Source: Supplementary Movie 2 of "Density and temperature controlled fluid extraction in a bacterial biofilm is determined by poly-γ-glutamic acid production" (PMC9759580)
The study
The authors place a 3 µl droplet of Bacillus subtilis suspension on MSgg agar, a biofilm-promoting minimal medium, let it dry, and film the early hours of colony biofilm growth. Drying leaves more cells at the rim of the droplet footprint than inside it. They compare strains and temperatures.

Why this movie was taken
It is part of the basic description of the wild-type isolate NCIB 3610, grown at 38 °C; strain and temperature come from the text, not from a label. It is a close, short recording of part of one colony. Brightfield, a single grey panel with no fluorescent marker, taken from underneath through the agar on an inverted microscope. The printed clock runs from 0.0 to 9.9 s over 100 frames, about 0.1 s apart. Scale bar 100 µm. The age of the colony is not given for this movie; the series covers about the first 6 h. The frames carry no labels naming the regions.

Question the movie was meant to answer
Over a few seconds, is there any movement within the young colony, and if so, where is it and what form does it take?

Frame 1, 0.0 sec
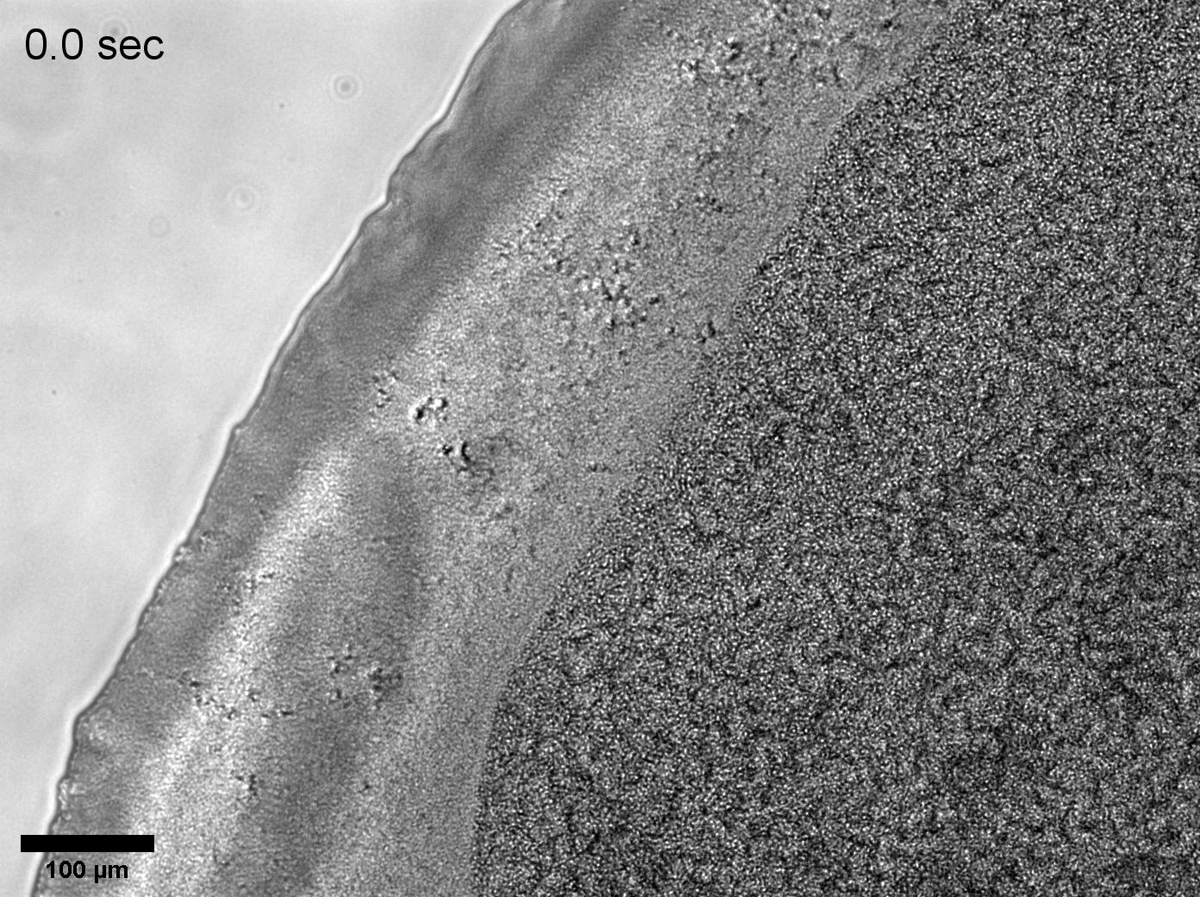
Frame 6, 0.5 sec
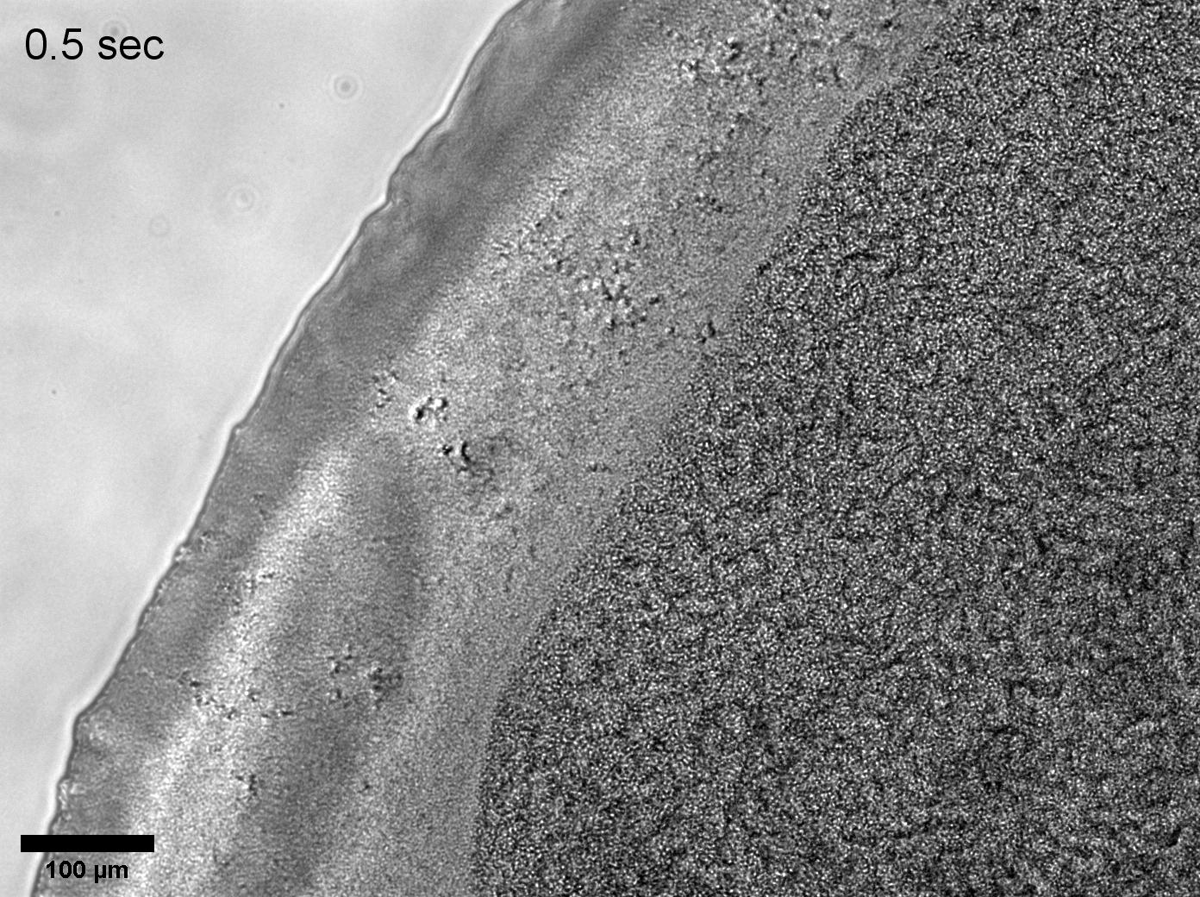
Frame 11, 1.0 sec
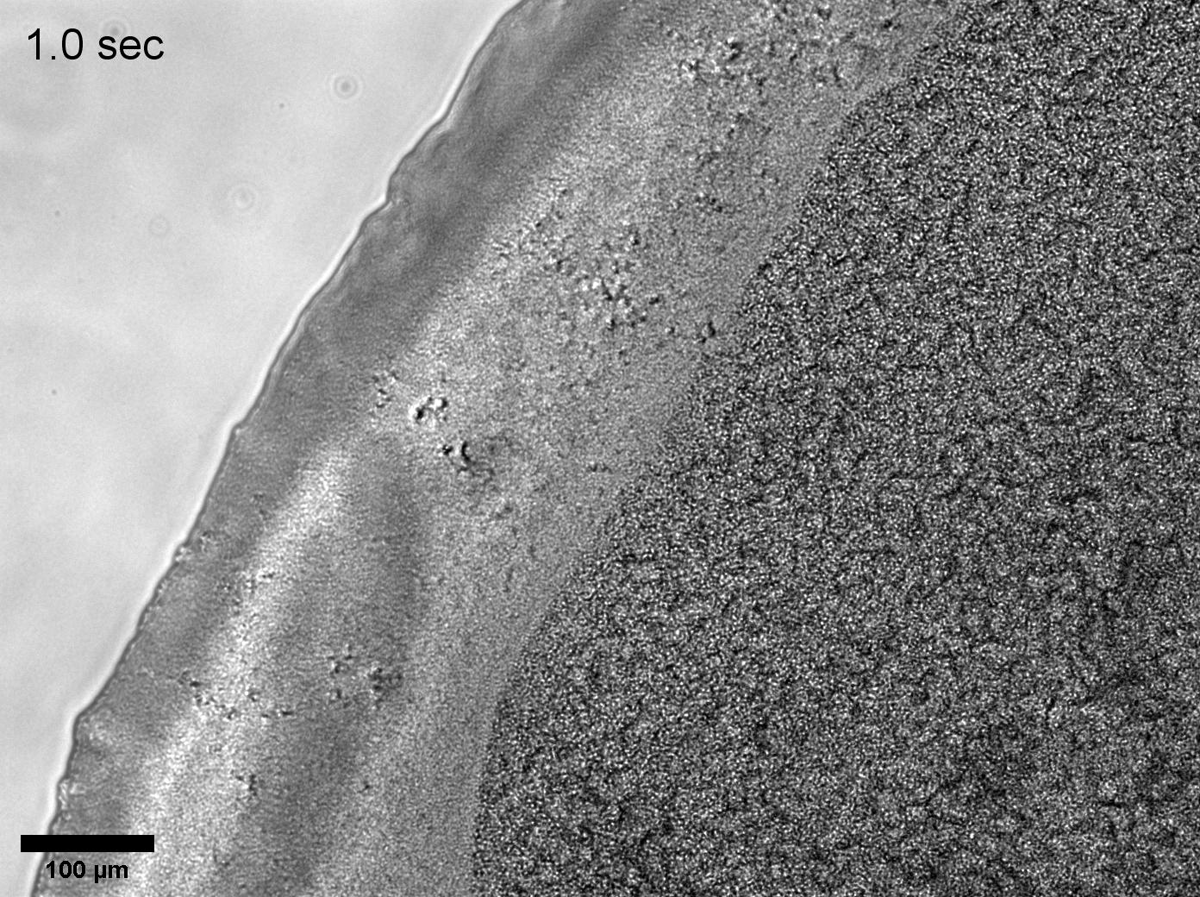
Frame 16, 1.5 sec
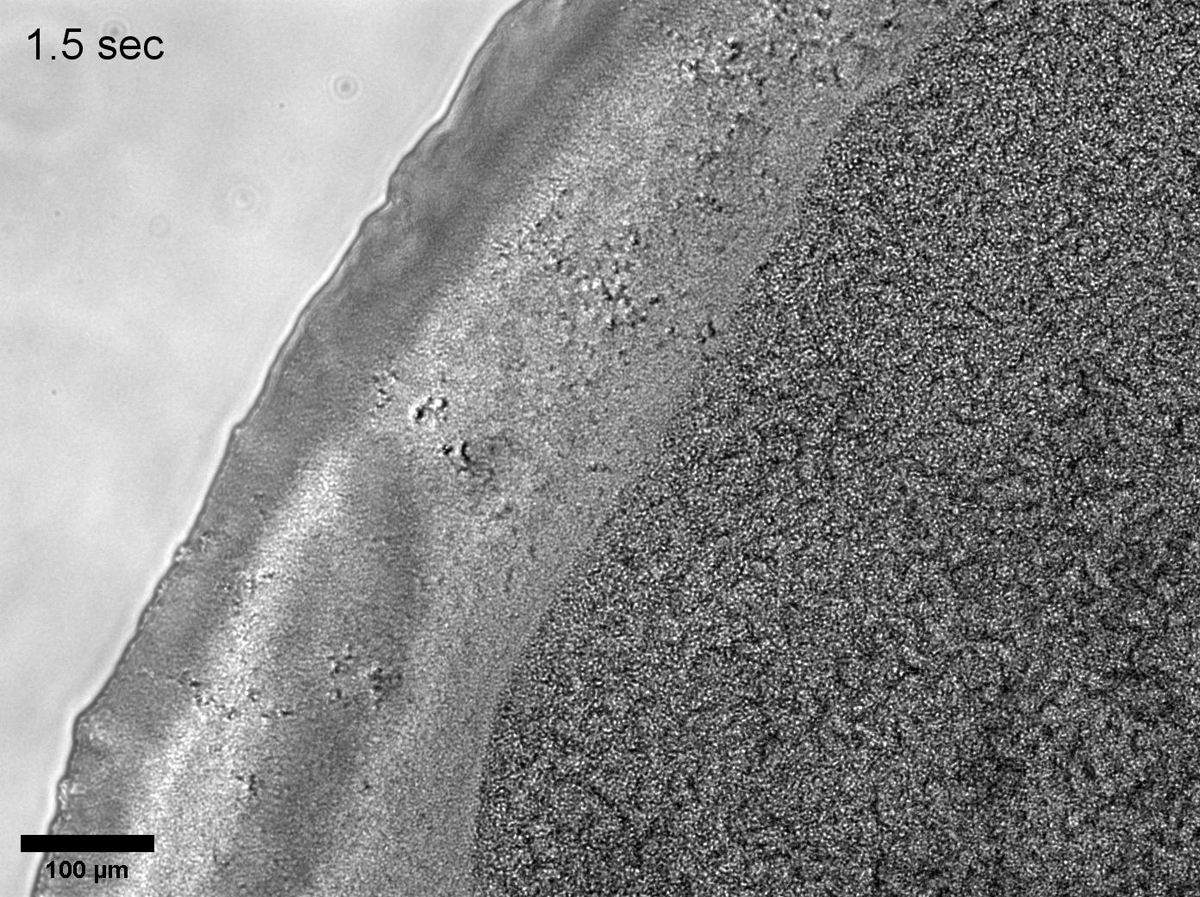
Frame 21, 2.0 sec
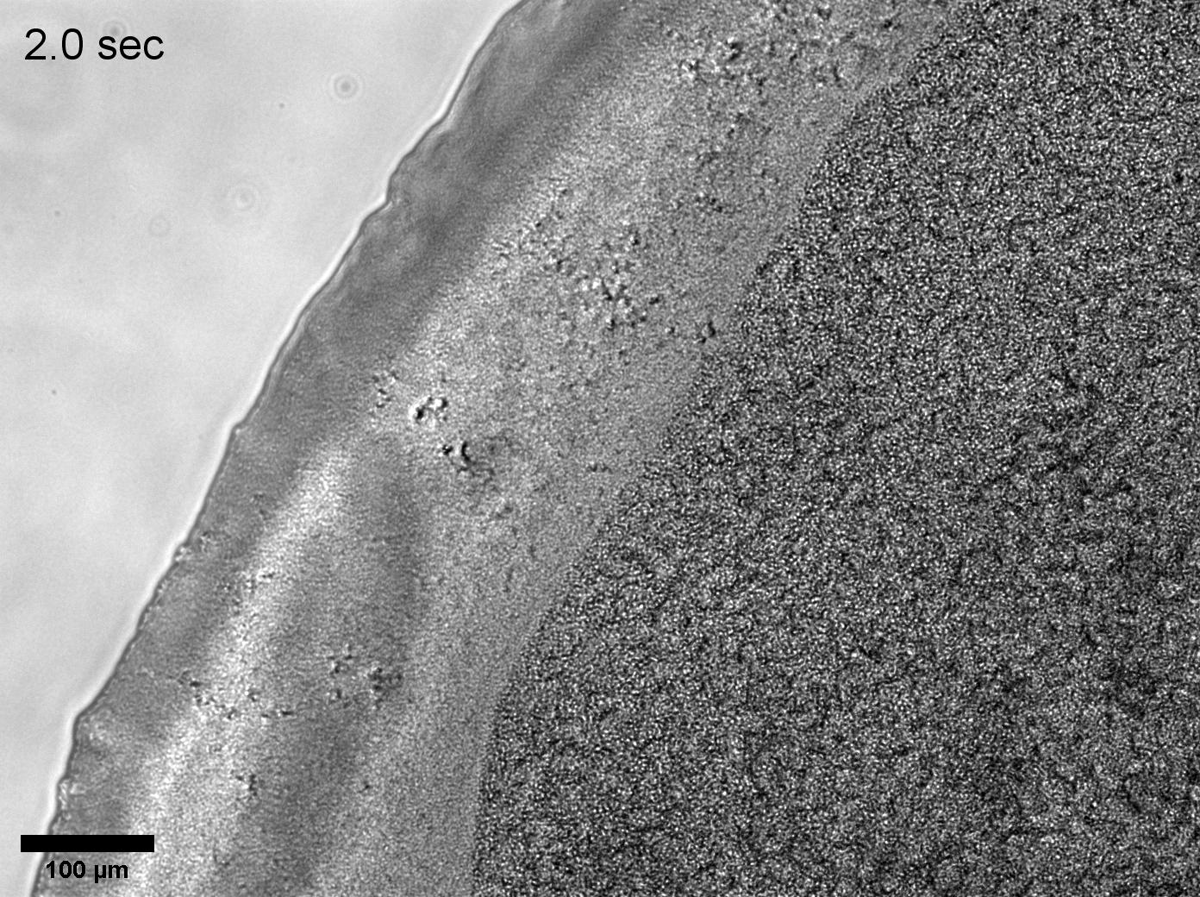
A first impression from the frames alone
Grain is replaced in tenths of a second while groups drift only a few micrometres per second. Frames and notes: the fine grain is largely replaced within half a second, yet coherent drift is typically 3–4 µm/s, only 1–2 µm in that time. Drift of that size cannot by itself replace the grain. Other work reports 50–60 µm/s for free dense suspensions (PMC6203773). Inference: either fast single cells pass one another in several layers with little net group motion, or cells mostly turn and jostle in place. A third possibility is that 0.1 s sampling loses fast cells, which at swimming speed would move several micrometres between frames, about a grain width or more, so the drift could underestimate true motion. The notes treated the slowness mainly as physical, and the sampling explanation remains open.

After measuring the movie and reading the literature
Fine grain drifts slower than broad swirls
In one young Bacillus colony the fine speckle is mostly reshuffled within a few tenths of a second, faster than its own slow drift can explain, while broader patches of shade drift the same way roughly twice as fast, so one speed does not describe the motion; which cells or depths cause this is untested.

What cannot be tested comes first: this file has no depth information, no labelled cells and no frames closer than 0.1 s, so cause and true cell speed stay open.

The colony interior moves and its rim does not. Interior correlation drops to 0.49 in 0.1 s and 0.16 in 0.5 s; the rim stays at 0.99 and reads 0.12 µm/s.

The turnover is confirmed. Where shade hardly moves, fine grain keeps only 0.39 after one frame; a simulated 4 µm/s swirl keeps 0.89. Drift does not replace the grain.

The speed needs correcting. 3–4 µm/s belongs to fine grain in 24 µm windows; larger windows give about 2 and broad shade about 6–8. Motion is coherent beyond the window, unlike simulated independent swimmers. Shade outran grain at 12 of 12 times in each of two regions here and two in the epsA-O movie, with ratios 1.85, 2.33, 2.06 and 1.40. Using shade instead of grain as instrument gives 3.11, 3.88, 2.77 and 1.53, so the size is loose.

Simulations with one flow, equal-speed layers with blinking fine grain, or added immobile cells return 0.93–1.05. Only mixed moving speeds reach the data: layered 1.81 and 2.78, same-plane 1.65. Cells of unlike speed are therefore the best reading, but layers are not shown, no model fits every measure, and a density wave passing through cells was not tested. My layered model also misses the nearly flat fine decay, and that flatness holds at 0.2 s but not at 0.1 s.

Sampling is part of the story. Large-window raw speed falls as frames are spaced out, and at 5 fps both bands lose persistent speed, which goes against a clean rejection. Yet a simulated 20 µm/s swirl at 10 fps is read as at least 10, so sampling alone would not turn one fast flow into 2–4.

The source reports swirls, PIV mean 2.1 µm/s (1–10) and slower motB, and leaves mechanism open; turnover and scale dependence are absent from what I read. Elsewhere, individual and group motion are known to differ in swarms and mobile and stationary cells to coexist. The 50–60 µm/s benchmark is a 3–4% suspension. What is left is a caution about speed estimates, seen in two movies.

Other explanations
1. 10 fps sampling loses fast cells: contributes about 50%, sole cause about 15%. For: raw drift falls with lag (2.1 to 1.3) and both bands fall at 5 fps. Against: simulated 20 µm/s swirl at 10 fps is read as 10.6 µm/s or more in raw windows, and equal speeds give ratio near 1.
2. Independent swimmers without group motion: about 5%. For: much of the decay and a small fine shift. Against: no correlation at 18 µm, weak persistence, ratio 0.81.
3. Turning, jostling or leaving focus in place as the main cause of turnover: about 20%. For: at 0.2 s decay hardly depends on wavelength between 8.7 and 4.6 µm (0.28, 0.28, 0.29, 0.26). Against: at 0.1 s it does (0.56, 0.51, 0.49, 0.43), and blinking of all cells would also erase the shade (0.33, a check, versus 0.85 observed). Blinking of fine grain alone does not create the speed ratio (0.93).
4. Broad shade is a density or focus wave outrunning cells: about 20%. Not simulated, not excluded.
5. Camera noise, vibration, compression: under 2% (rim 0.99, 0.12 µm/s).

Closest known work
Nearest opened: PMC4598630 (passages): labelled cells in swarms follow Lévy walks, and PIV or optical flow cannot resolve individual long-time motion. Same: group velocity is not cell motion. Differs: swarms, labelled tracks.
PMC9200279 (opened, passages): B. subtilis swarm-to-biofilm transition with coexisting mobile cells and stationary aggregates, 50 fps. Same: mixed mobility. Differs: aggregates lie side by side and are resolved.
PMC4613199 (opened, passages): bead flow 6.7 µm/s in B. subtilis swarm, beads about 15 µm above cells; quotes about 10 and above 20 µm/s for cells. Differs: tracers above a swarm.
PMC6203773 (opened, passages): 3–4% volume-fraction suspension, about 50–60 µm/s. Different medium and density, so a weak benchmark.
PMC9759580 (source, opened): slow PIV speeds only.
PMC6881698: abstract only.
LEFT AS NEW: only the band-dependent drift and sub-second turnover inside the fluid zone of a PGA-wetted young colony, in 2 movies.

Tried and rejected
Direct conditioned ratio of 3–10: an independent-swimmer simulation gives a similar value through selection on noise; replaced by time-separated estimates. 16 px windows: near null. Claim that broad drift is unaffected by thinning: withdrawn, since persistent speed fell in both bands at 5 fps; thinning also doubles the time separation, so it cannot isolate sampling. Claim that fine decay is simply wavelength-independent: narrowed to 0.2 s and later. Layering as the favoured cause: weakened, same-plane mixing gives 1.65. About 20 µm/s from small-wavenumber decay: not used, pattern remodelling contributes.

